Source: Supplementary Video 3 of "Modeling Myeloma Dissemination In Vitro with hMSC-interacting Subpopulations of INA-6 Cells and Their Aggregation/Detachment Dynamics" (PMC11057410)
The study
The authors co-culture INA-6, a human multiple myeloma cell line, with primary human bone marrow-derived mesenchymal stromal cells (hMSCs) from hip arthroplasty patients without myeloma. They use time-lapse microscopy and separation assays to study how myeloma cells interact with stromal cells and with each other.

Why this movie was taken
It is one of the example recordings of INA-6 cells on a confluent hMSC layer (seeding ratio INA-6:hMSC 4:20), used to categorise cell behaviour around division. Single grey-scale panel that looks like brightfield; no fluorescent marker is apparent in the frames supplied. The hMSCs were stained with PKH26 in the live-imaging protocol, but no colour is seen here. The methods give one image every 15 min for up to 63 h; this clip's printed clock runs from 0 to 600 min. Whether 0 min is the start of the co-culture is not stated. Scale bar 20 µm. No drug treatment is stated.

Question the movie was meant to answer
How does an INA-6 cell on the stromal layer behave over time, and if it divides, how do the daughter cells move, if at all, relative to each other and to the layer?

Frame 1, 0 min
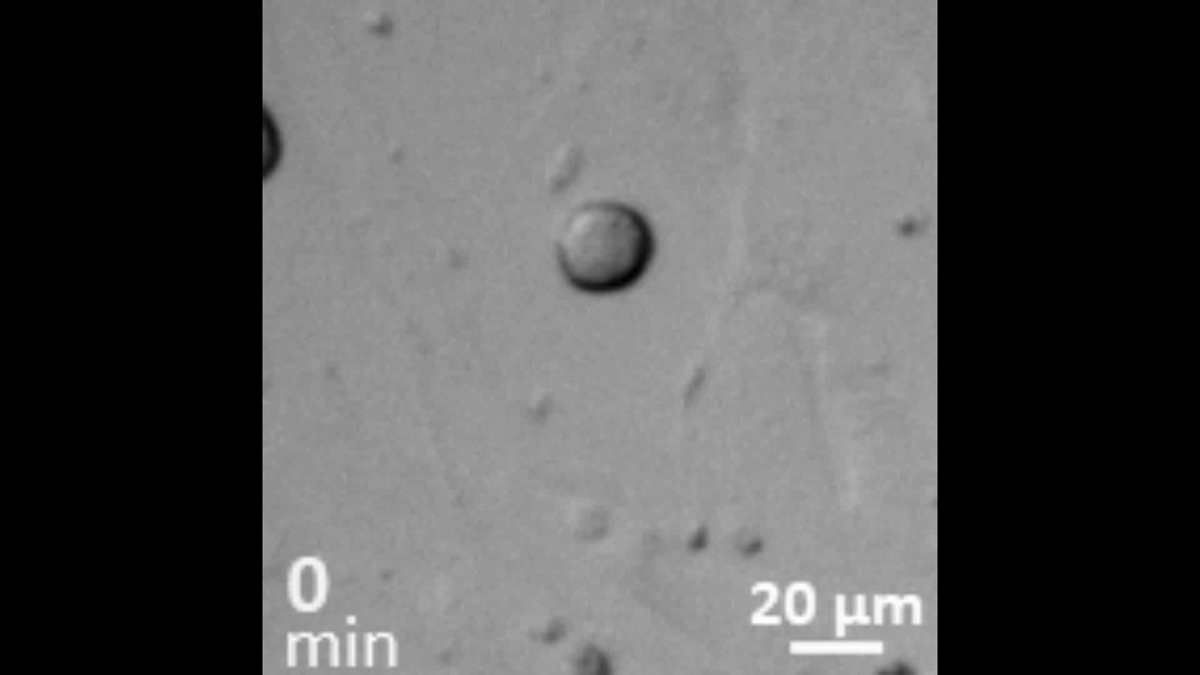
A single INA-6 myeloma cell sits on a confluent sheet of bone marrow stromal cells, a simplified version of the niche in which myeloma grows. The hMSCs are flat and thin, so they show only as faint, elongated edges beside and below the myeloma cell. In marrow, stromal cells are known to hold myeloma cells through adhesion molecules such as integrins and to supply survival signals including IL-6, the cytokine on which INA-6 cells depend. A myeloma cell that divides here could leave both daughters on the stroma, or one daughter could lose its hold and move away, which would be a step towards dissemination. The recording follows one cell to see which happens.

At the moment the INA-6 cell is nearly spherical, with a smooth, sharply refracting border and no visible protrusion or spreading onto the layer. It measures about 20 µm across, which may mean it has grown late into its cycle or has already rounded for mitosis. No furrow or chromosome plate can be made out, and suspension-type plasma cells are round in interphase too, so its stage is open. One image also cannot tell firm attachment from simple resting. Part of another round cell, probably also INA-6, lies at the edge of the field, too far away to touch it.

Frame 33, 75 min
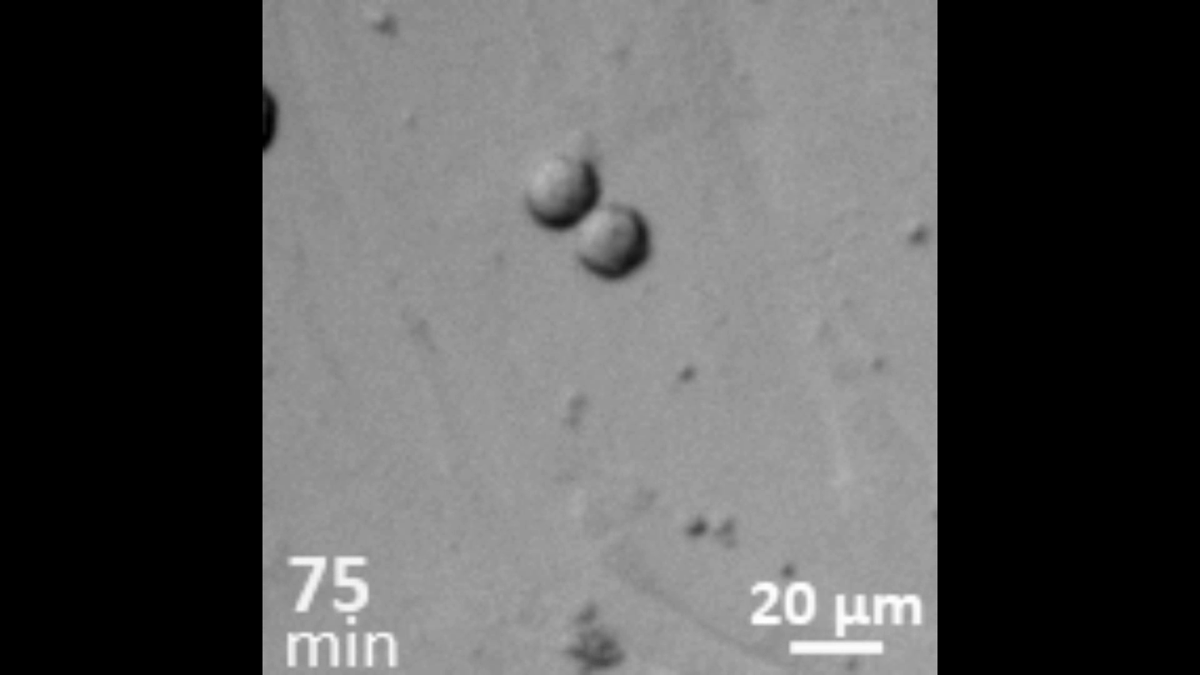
The INA-6 cell has divided on the stroma, which settles the earlier doubt: it was a cell close to or already in mitosis. It stayed round and undivided through 45 min, when its surface had become slightly uneven. By 60 min a furrow had cut it into two lobes, so ingression took less than about 15 min, presumably driven by an actomyosin ring. Both lobes were ruffled and knobbly then, which fits the blebbing that other dividing cells use to release cortical pressure at their poles.

By 75 min the daughters have smoothed into spheres about 16 µm across, as expected if each took half the mother's volume. They still touch, but the line joining them has turned by roughly 40° since cleavage, so at least one has shifted over the layer. A remaining midbody bridge or cell-cell adhesion could hold them together; neither can be resolved. Neither daughter has visibly spread on the hMSCs or left its sister.

A faint, elongated body about 9 µm long lay on the layer beside the mother at 0 min, with a clear gap between them. It reached her edge by about 45 min and now abuts one daughter, so it is not an outgrowth of that cell.

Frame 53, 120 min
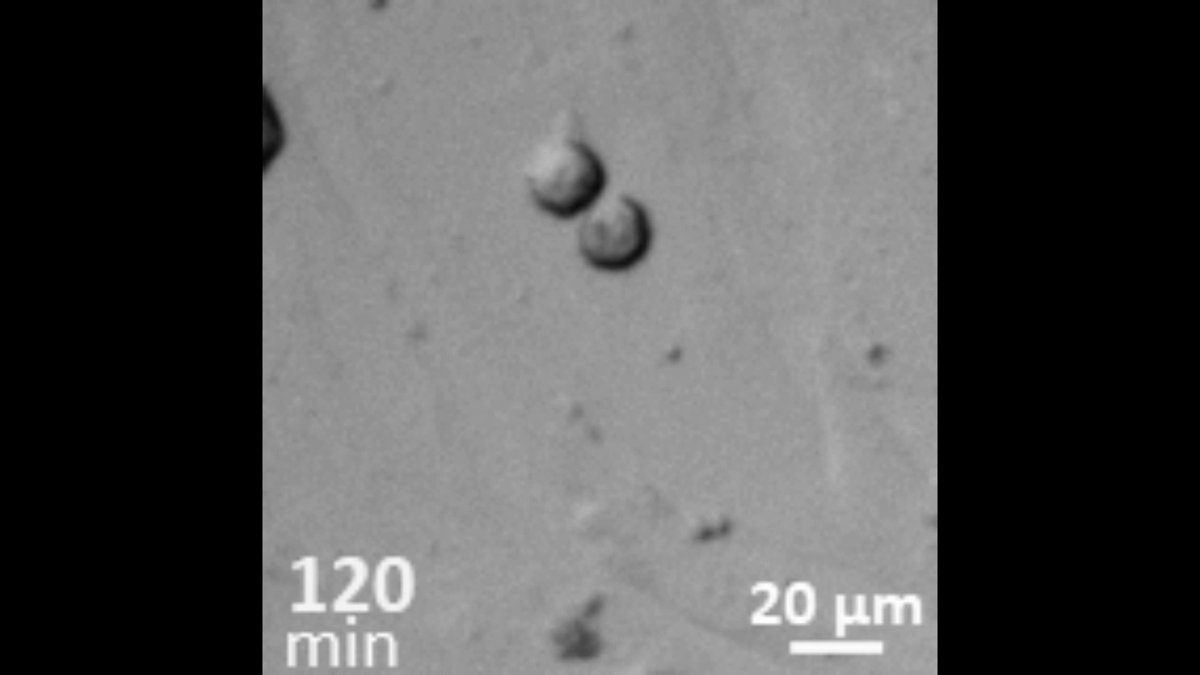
The two daughters stay together on the stroma for 45 min after separating into spheres, and neither shows a clear protrusion of its own. The faint streak on the first daughter, the one farther from the stromal edges, looks like a protrusion facing away from its sister. It is in the same place as the faint body that lay detached beside the mother before division, so it is probably a cell fragment or a raised part of an hMSC that the daughter abuts. Between 75 and 120 min it shifts about 5 to 6 µm, much like a particle on the layer nearby, which fits an object carried by the stroma.

The first daughter does change shape: it steps about 5 µm at 90 min and bulges toward this body, then is rounder and partly back by 105 min. Its cortex may be remodelling as it leaves mitosis, or it may be sticking to the body. The sister remains round. Their centres stay about 15 to 16 µm apart, one cell diameter, and their axis swings by only about 10° and partly back, so contact persists with little reorientation. A midbody bridge or adhesion could still explain that. The neighbouring cell at the field edge has become angular, perhaps also remodelling.

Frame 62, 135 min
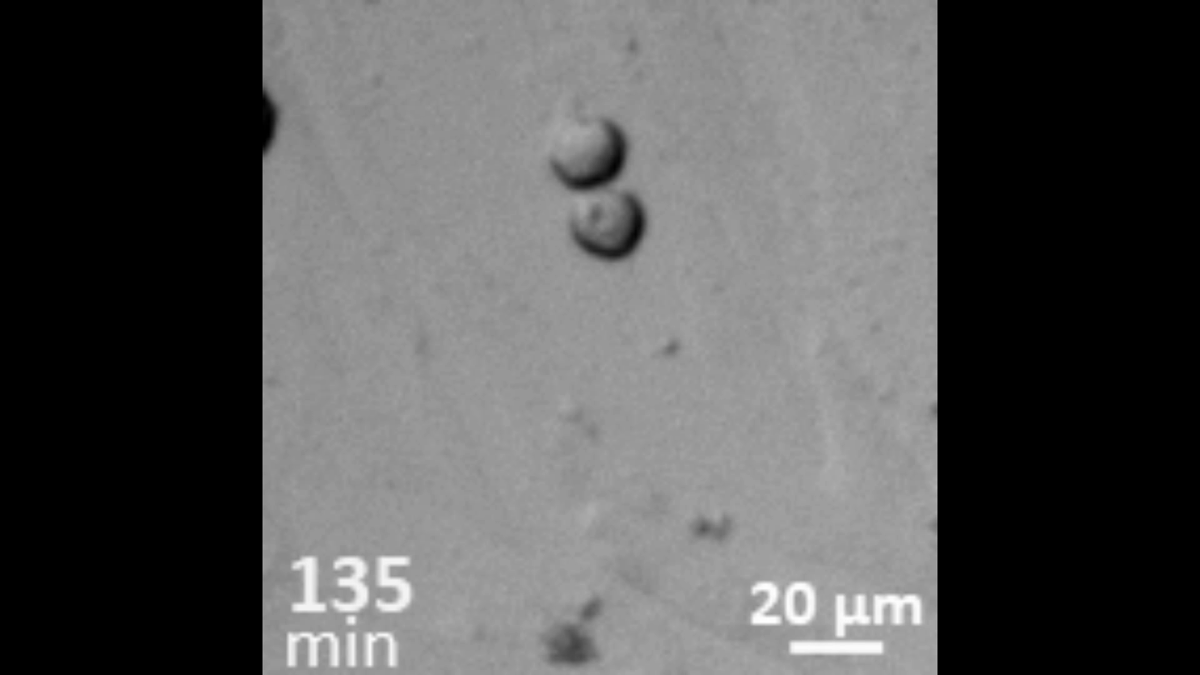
The first daughter has moved about 7 µm while its sister shifted only about 3 µm, little more than debris on the layer. The pair's axis swings by about 25°, the largest turn since they rounded up, yet their centres stay about 15 to 16 µm apart. The moving daughter has therefore pivoted around its sister rather than pulling away. Cell-cell adhesion or a flexible midbody bridge could allow this, and neither is resolved.

The faint body beside the first daughter shifts much less than the cell, so less of it shows and it now lies off to one side. The cell has slid along an object resting on the layer, and nothing here shows it pulling itself forward by an anchored protrusion of its own. The daughter's bulge toward that body is gone and it is round again. Crawling, a turn about the sister contact or uneven movement of the hMSCs could drive the swing. The sister's outline is slightly less circular, perhaps from early cortical remodelling, but it has not spread. The neighbouring INA-6 cell looks rounded again, so its angular shape was brief.

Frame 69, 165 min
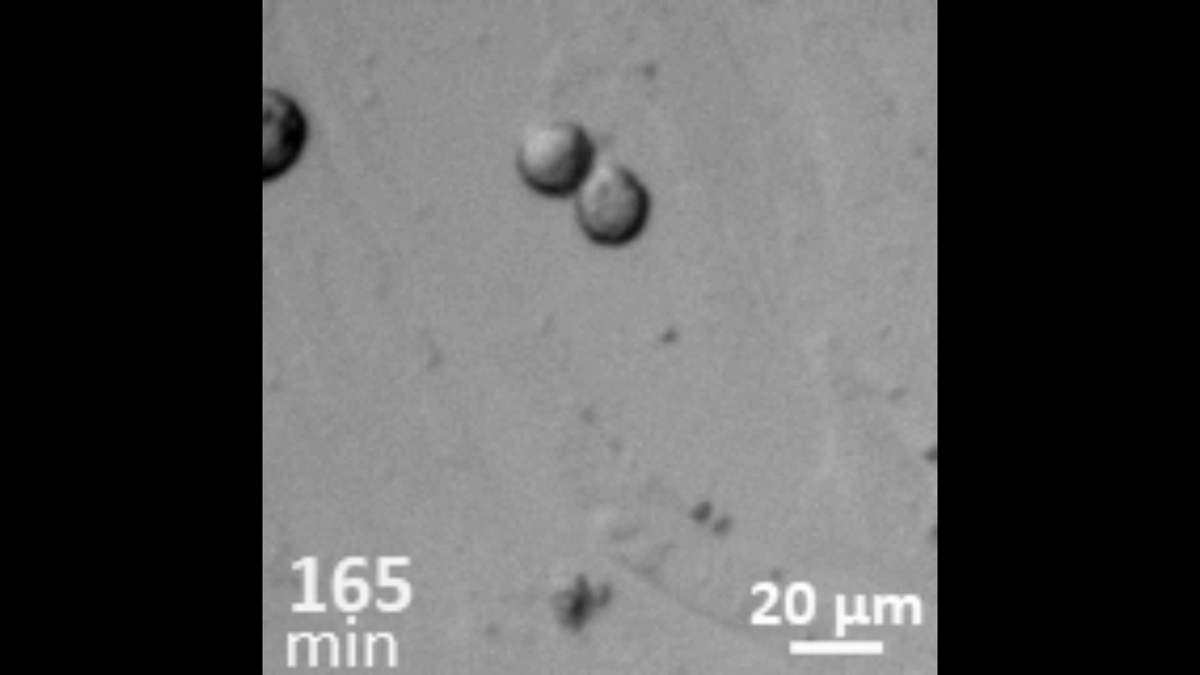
The daughters keep pivoting around each other instead of separating. Their axis swings by about 13° by 150 min and a further 22° or so by 165 min, while their centres stay about 15 to 16 µm apart. The first daughter travels about 7 µm; its sister shifts about 4 µm, more than most debris on the layer. A contact that holds distance but allows turning fits cell-cell adhesion or a flexible midbody bridge.

At 150 min the first daughter is pear-shaped, drawn out toward the faint body on the layer, perhaps because it is stuck to it. By 165 min the cell has rounded and the body is no longer at that side. A faint smudge now lies in the notch between the daughters, about 8 µm away, and could be the same body swept along as the pair turned. That would mean it was only loosely held by the stroma, but its identity is uncertain.

The sister is now remodelling too: angular at 150 min, then egg-shaped and tapered beside the contact and the smudge, probably through cortical actin, although the smudge may exaggerate the taper. The neighbouring cell has moved about 6 µm farther into view, but remains over 40 µm from the pair.

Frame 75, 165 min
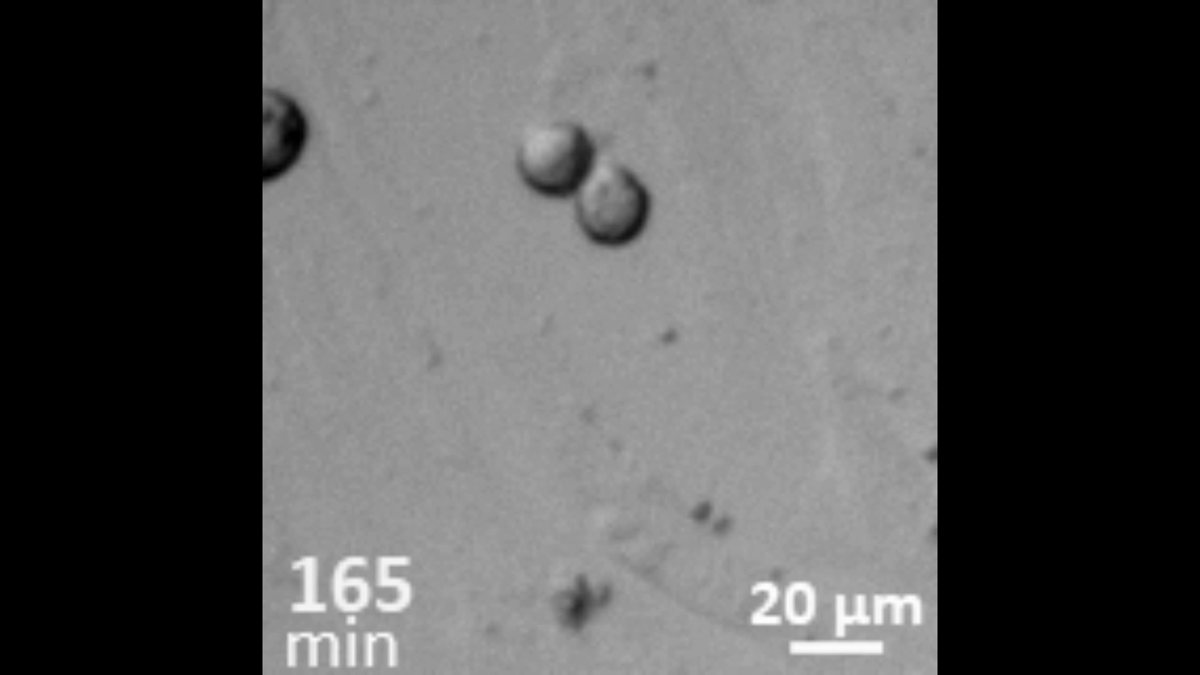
No biological time passes here: the clock stays at 165 min and the same image is held, so the cells' stillness says nothing about whether the daughters have paused, bonded more firmly or anchored to the stroma. The INA-6 daughters are still in contact on the hMSC layer, one round and the other tapered beside the contact, with their centres about 15 to 16 µm apart. Whether adhesion or a midbody bridge holds them together remains open until the recording moves on.

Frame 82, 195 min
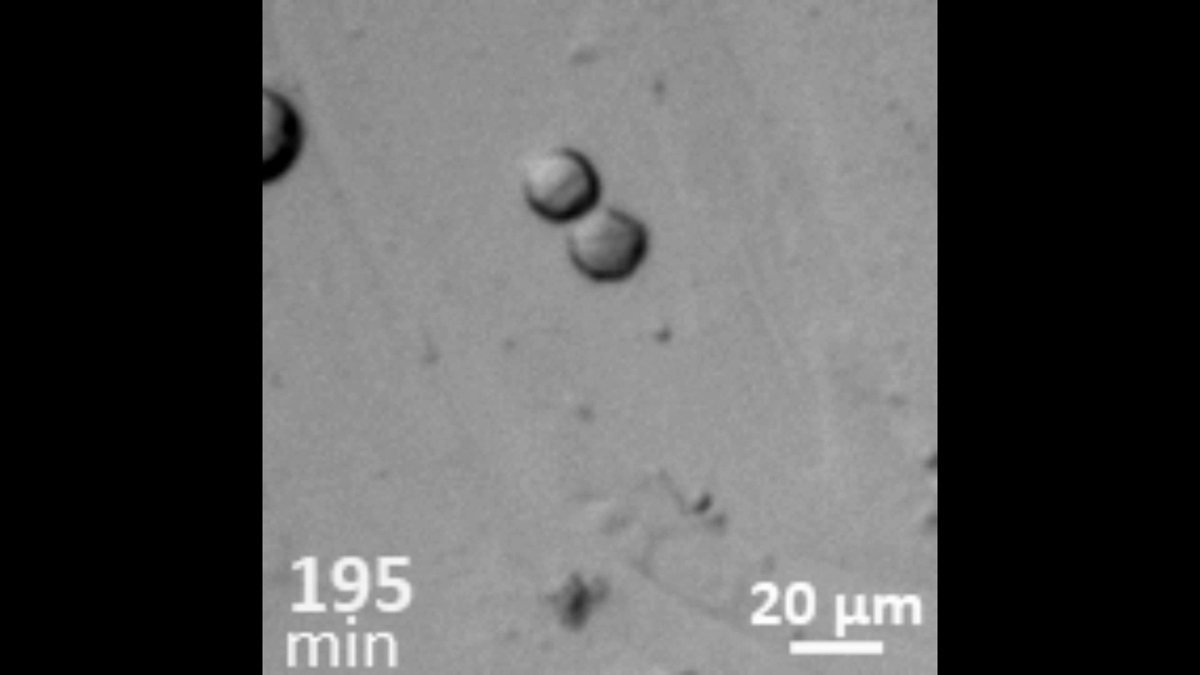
The daughters now travel as a pair over the stroma. By 180 min the sister that had stayed nearly still moved about 4 µm around the first daughter, which barely shifted. By 195 min both had moved about 5 µm in the same direction, toward the stromal edges. Their centres stay about 16 µm apart and the pivot slows, from about 9° to about 5°, so their link survives movement as well as turning. One cell may be towing the other through adhesion or a midbody bridge.

Most debris on the layer stays put, which rules out a shift of the whole field, but one particle near the pair moves about 4 µm in a similar direction. Local hMSC movement could therefore carry part of their load, alongside active crawling.

The sister's cortex keeps remodelling: it loses its taper, becomes uneven by 180 min and is bluntly angular by 195 min. The faint smudge in the notch between the cells is last seen at 180 min. The first daughter stays round, with at most a slight point facing away from its sister. Neither cell has flattened onto the stroma.

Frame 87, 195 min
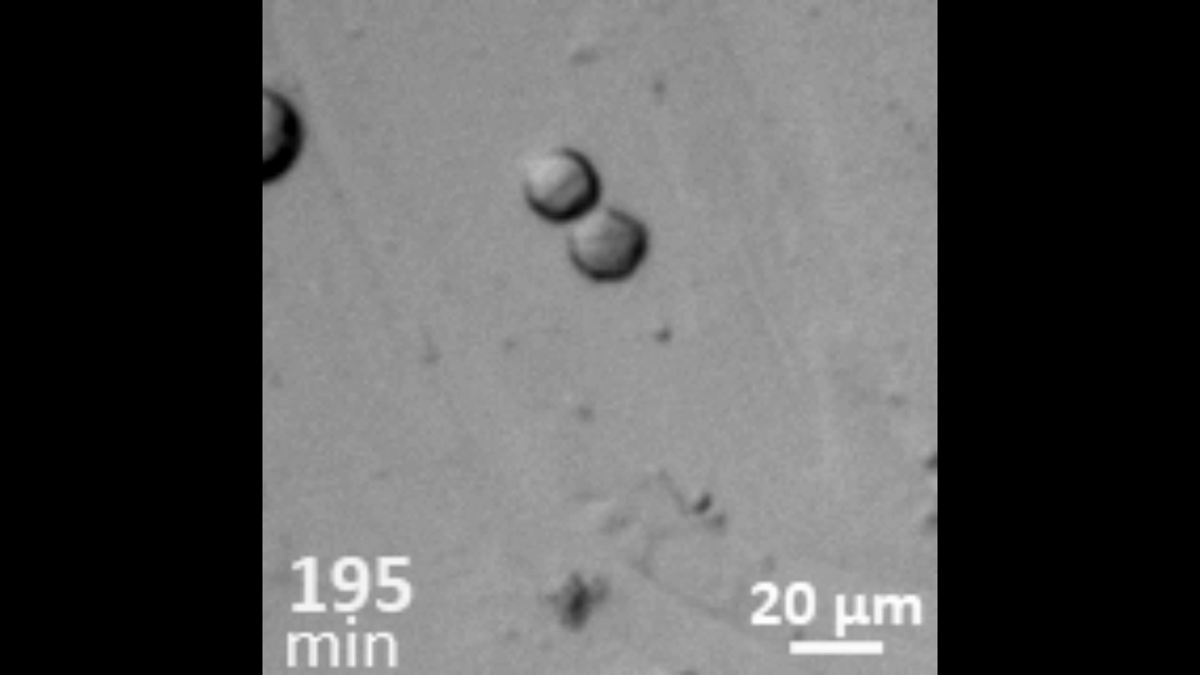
The INA-6 daughters have no biological time to act here: the clock remains at 195 min and the same image is held. Their stillness is therefore no evidence that their shared movement has stopped or that either has gripped the hMSC layer more firmly. They are still a touching pair about 16 µm apart, the first daughter round with at most a slight point facing away from its sister, and the sister bluntly angular. Whether adhesion or a midbody bridge links them, and whether they crawl or are partly carried by the stroma, stays open until the next recorded time point.

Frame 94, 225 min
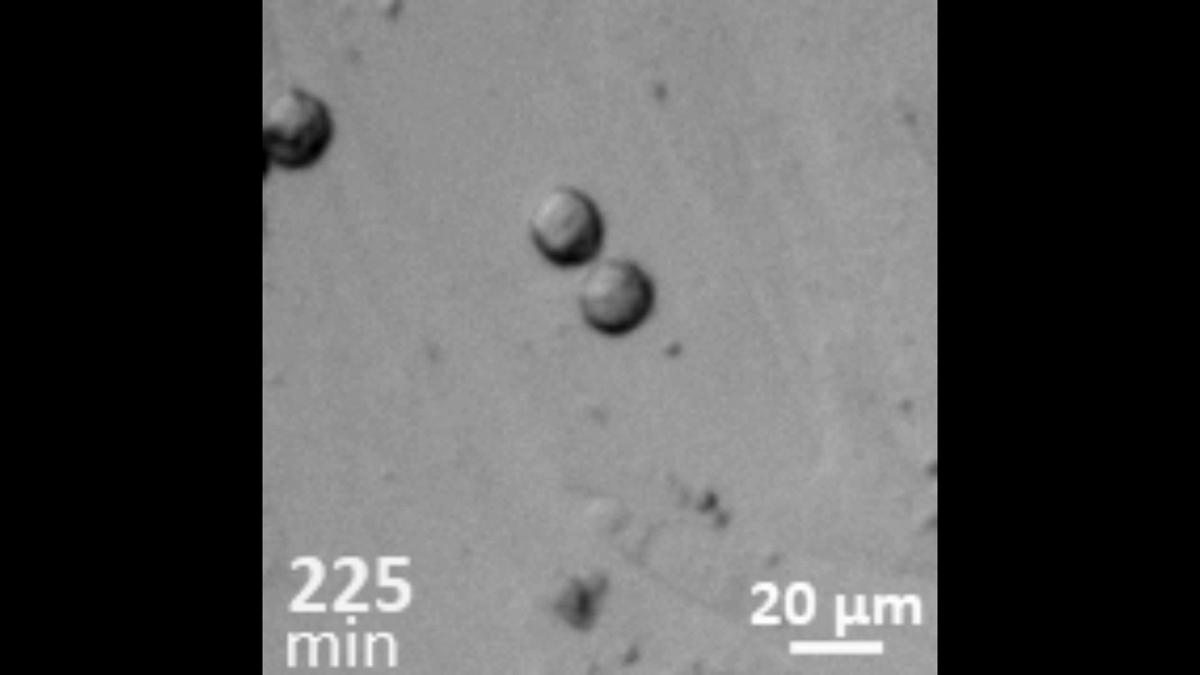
The INA-6 daughters keep crossing the stroma together, but their contact is loosening. Each moves about 7 µm by 210 min. The sister then advances a further 5 µm or so while the first daughter manages only about 3 µm, and their centres spread from about 16.5 to 18.5 µm. The first daughter has become oval, drawn out toward its sister, which could mean it is pulled by a remaining link or is extending to follow. Contact is now at most a narrow point; low contrast at the sister's near edge hides whether it has broken.

A nearby particle moves about 4 µm the same way and most debris less, so hMSC movement cannot account for the whole 9 to 11 µm; crawling or fluid movement probably adds the rest. The axis swings about 7°, then back. The sister's flattened side at 210 min has rounded up, so its cortex is still remodelling.

The neighbouring INA-6 cell looks smaller and ruffled, with another rounded edge beside it at the field border. It may have divided, but the border hides the proof.

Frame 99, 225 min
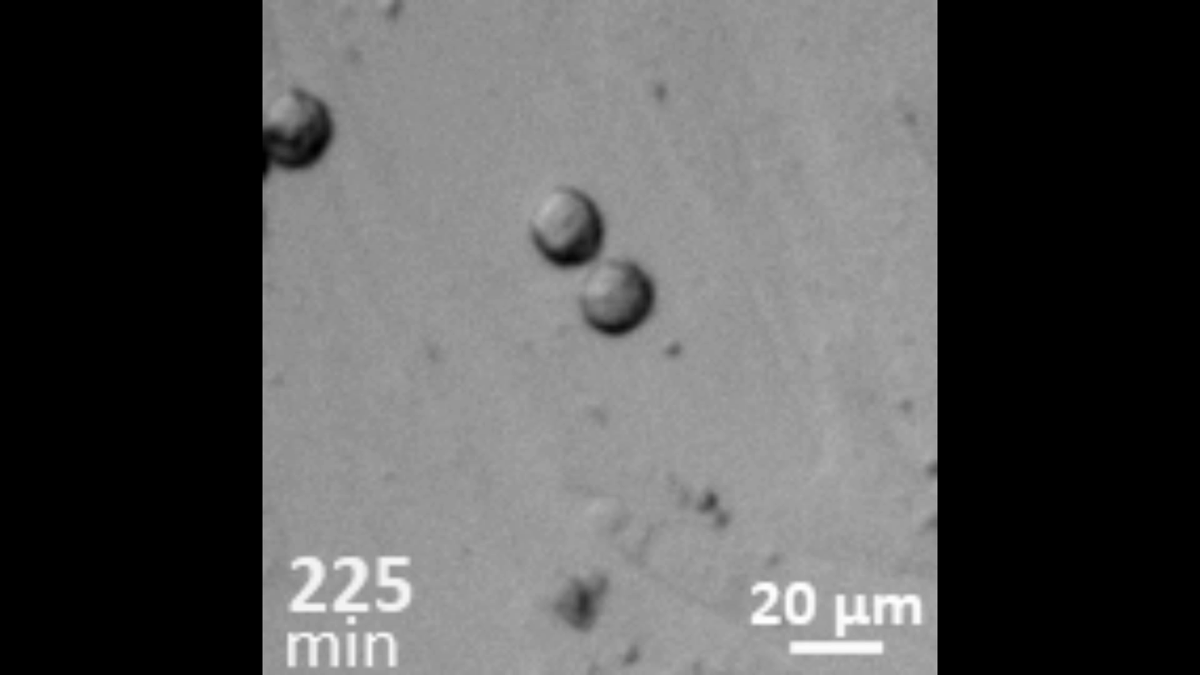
The INA-6 daughters have had no biological time to act: the clock stays at 225 min and the same image is held. Their stillness therefore does not show that the loosening has stopped, that the sisters have settled at a fixed spacing, or that either has gripped the hMSC layer.

The sisters remain about 18.5 µm apart centre to centre, slightly more than one cell diameter, with the first daughter oval toward a rounder sister. If a thin midbody bridge or membrane tether still joins them, the first daughter should follow or be drawn back; if the link has broken, the gap should widen as each moves independently. Only the next recorded time point can separate these. Whether the neighbouring INA-6 cell has divided at the field border is equally unresolved.

